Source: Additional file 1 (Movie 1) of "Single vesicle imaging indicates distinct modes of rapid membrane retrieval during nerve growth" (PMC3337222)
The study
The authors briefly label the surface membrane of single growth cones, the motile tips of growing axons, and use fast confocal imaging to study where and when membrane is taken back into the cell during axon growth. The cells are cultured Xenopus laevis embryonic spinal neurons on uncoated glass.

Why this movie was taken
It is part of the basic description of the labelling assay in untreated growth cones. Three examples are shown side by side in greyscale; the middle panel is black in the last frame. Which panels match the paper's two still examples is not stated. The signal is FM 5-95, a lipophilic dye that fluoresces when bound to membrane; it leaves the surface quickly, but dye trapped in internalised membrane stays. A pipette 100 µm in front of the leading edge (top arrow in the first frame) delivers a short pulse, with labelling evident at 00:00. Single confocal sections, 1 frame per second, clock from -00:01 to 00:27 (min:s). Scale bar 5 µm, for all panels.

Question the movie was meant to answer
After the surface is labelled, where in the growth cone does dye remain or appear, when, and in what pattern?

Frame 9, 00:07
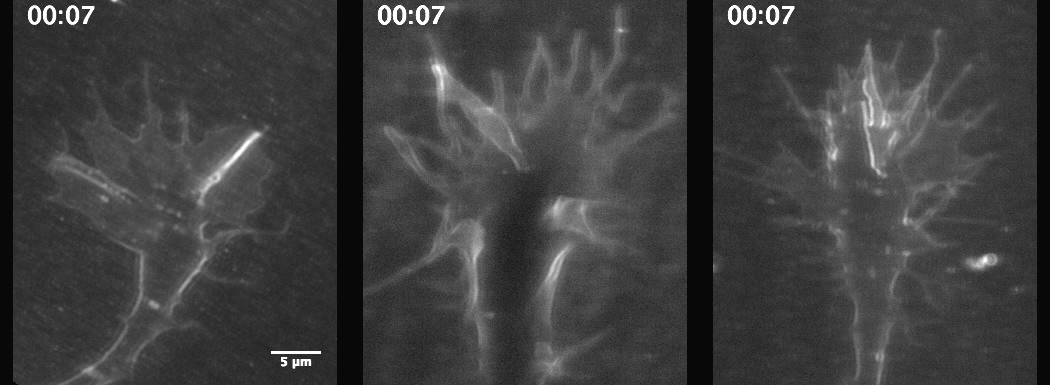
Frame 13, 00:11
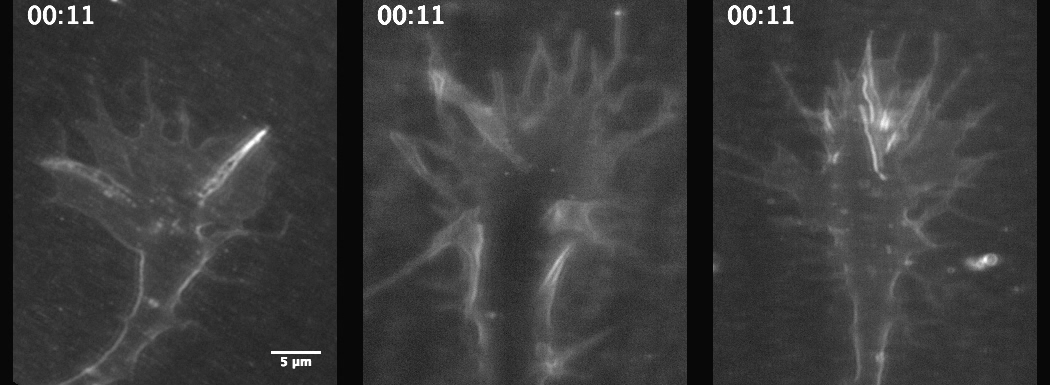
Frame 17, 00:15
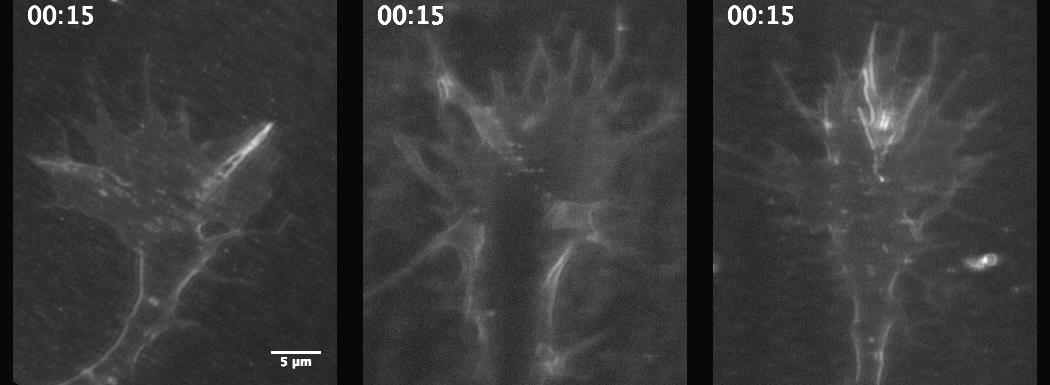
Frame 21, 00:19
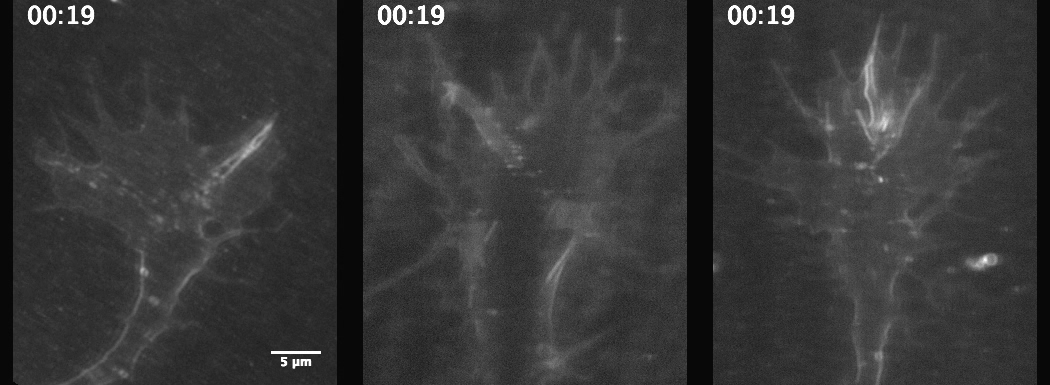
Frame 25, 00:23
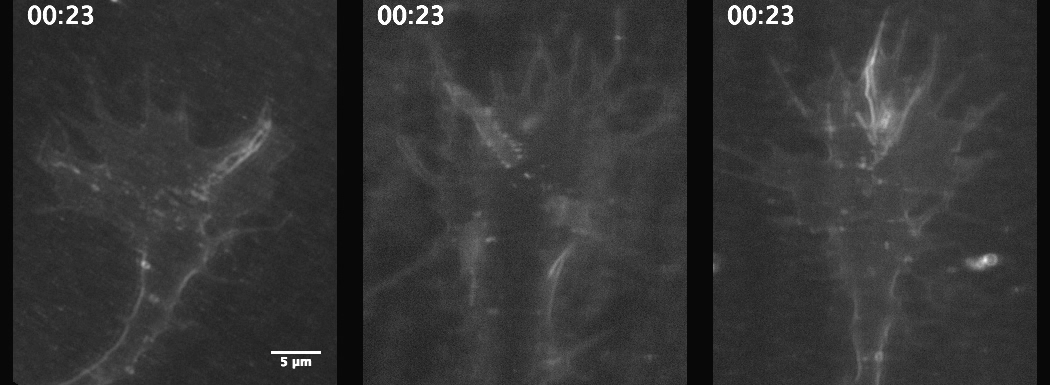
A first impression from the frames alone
A fold divides through parallel rails and cross-bars, from its inner end outward. Frames: the solid ridge first shows a loop near its inner end (about 00:07), then a chain of dark-centred loops (00:11). Its outer part later opens into two parallel edges (00:19-00:24), and cross-bars about 1 µm apart appear at 00:25 and persist to 00:27. The segmentation front takes roughly 15-18 s to travel most of the ridge. Established: pearling of a simple tubule gives in-line bulbs joined by thin necks. Inference: rails with transverse bars suggest a flattened trough or ribbon partitioned at regular sites, so one fold could yield many similar compartments. The outward-moving front suggests that a local trigger, such as tension loss or actin disassembly, spreads from the central domain. Sealing of the segments is not shown.

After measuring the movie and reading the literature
Growth cone fold opens, then breaks into spots
One bright fold on a nerve growth cone opens into paired lines, inner half before outer half, and then shows spots and short bars; the source paper already pictures this same fold as membrane uptake, and neither sealing nor regular spacing is shown.

Sealing, three-dimensional shape and cause cannot be tested in this single-plane movie, and the full sequence of rails followed by bars was seen in one ridge only, in none of five other movies opened.

In that ridge, a loop appears about 2.5 µm from the inner end at 00:07-00:08, dark-centred loops by 00:09-00:11, paired lines in the outer part at about 00:18-00:24, and bars at the tip at 00:25-00:27. Bars at the inner end come slightly earlier.

Several measurements oppose the first reading. The ridge was not one solid line: a fainter second line lay beside its inner half at 00:01-00:04 and then merged with it or left the plane. There is no smooth front. From 1 to 6 µm the onset of paired lines is scattered between 8 and 14 s; a separate gap opens at 7.5-9 µm at 19-22 s, while the stretch between opens later or never, across thresholds. Only inner half before outer half remains. The detector also responds to a branch (40% of bins) and a filopodium (23%), against 37% for the ridge, so it cannot stand without the images. Saturation could hide early outer rails. Peak spacing is no more regular than filtered noise.

The microscope is a slit scanner. Bars lie at 28-34 degrees, near the 30-degree noise streak. Puncta are stretched at most 1.28-fold while tip bars are about 1.3 by 0.45 µm, so blur alone does not make them, but scan direction and ridge normal are confounded.

Dye retention is mixed. Whole-ridge excess fell to 52% and surface to 60%, against net trapping. Inner-end spot contrast rose late while the surface dimmed, which could mean trapped dye or a focus change.

The source paper already shows the event. Figure 2A R2 is this ridge, with bars marked as nascent vesicles; the text gives a central-to-peripheral order and 27 of 31 ridges with uptake. Figures 3A and 4A show related spots or stacked bars on folds. In Movie 4 the bars appear in the outer part first, against one consistent order. Figures 1 and 12 add the assay control and event counts, not the geometry.

The nearest later paper opened, on macrophage ruffles, reports several macropinosomes along one ruffle. What is left as new is an undescribed shape in one ridge. A ribbon partitioned at regular sites by a moving front is not supported, and interest is low.

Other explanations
A) One open ruffle that ripples, tilts or collapses through the section: about 0.2. For: single plane; ridge bends as the lamella edge reaches it; bars appear abruptly at the tip; no net dye retention. Against: inner spots gain contrast late.
B) One flattened ribbon partitioned at regular sites by an outward-moving front: about 0.08. For: rails about 0.7-0.9 µm apart, tip bars, stacked bars in Movie 4. Against: spacing like noise; no smooth front; second line from the start; Movie 4 bars in the outer part; sealing unseen.
C) Bars wholly due to line-scan blur of round vesicles: about 0.07. For: bars lie at 28-34 deg, streak at 30 deg; bands in the middle panel and Movie 2 mostly within 8 deg of the scan axis, one at 16 deg. Against: puncta stretched only 1.0-1.28-fold, tip bars about 3:1. The tip's ridge normal is also near 30-40 deg, so the two directions are confounded; the same holds for Movie 4.
D) Spreading trigger such as tension loss or actin disassembly: untested; the separate second gap speaks against a single steady front.

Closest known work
PMC3337222 (opened): nearest; same ridge, same broad order, read as vesicle formation. Left as new: only the geometry (rails, bars, a separate second gap), in one ridge.
PMC8355319 (opened, passages): macrophage lattice light-sheet; several macropinosomes form along one ruffle near its base when smaller extensions meet it. Same: many compartments from one fold. Differs: cell type, 3D, size (counted >1 µm), no such ladder in passages read.
PMC8042924 (opened, passages): Rac1 dorsal ruffles, mean thickness 0.83 µm, collapse to compact folds and macropinosomes; no serial partition in passages read.
PMC3630194 (opened, passages): LSM 5 LIVE is a slit scanner; used for the artefact test.

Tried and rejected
Projection test for stripe angle: unreliable angles in control regions, dropped; noise autocorrelation gave 0 deg in three other fields and 174 deg in a fourth. Orientation of all puncta was weakly ordered (R 0.03-0.47). Mean central puncta in the left panel are nearly round, against strong blur. Dip score alone is not specific (controls) and is erratic at the inner end. Not run: inner-to-outer timing measured in other ridges, sealing, volume data. Eight searches gave no closer case.

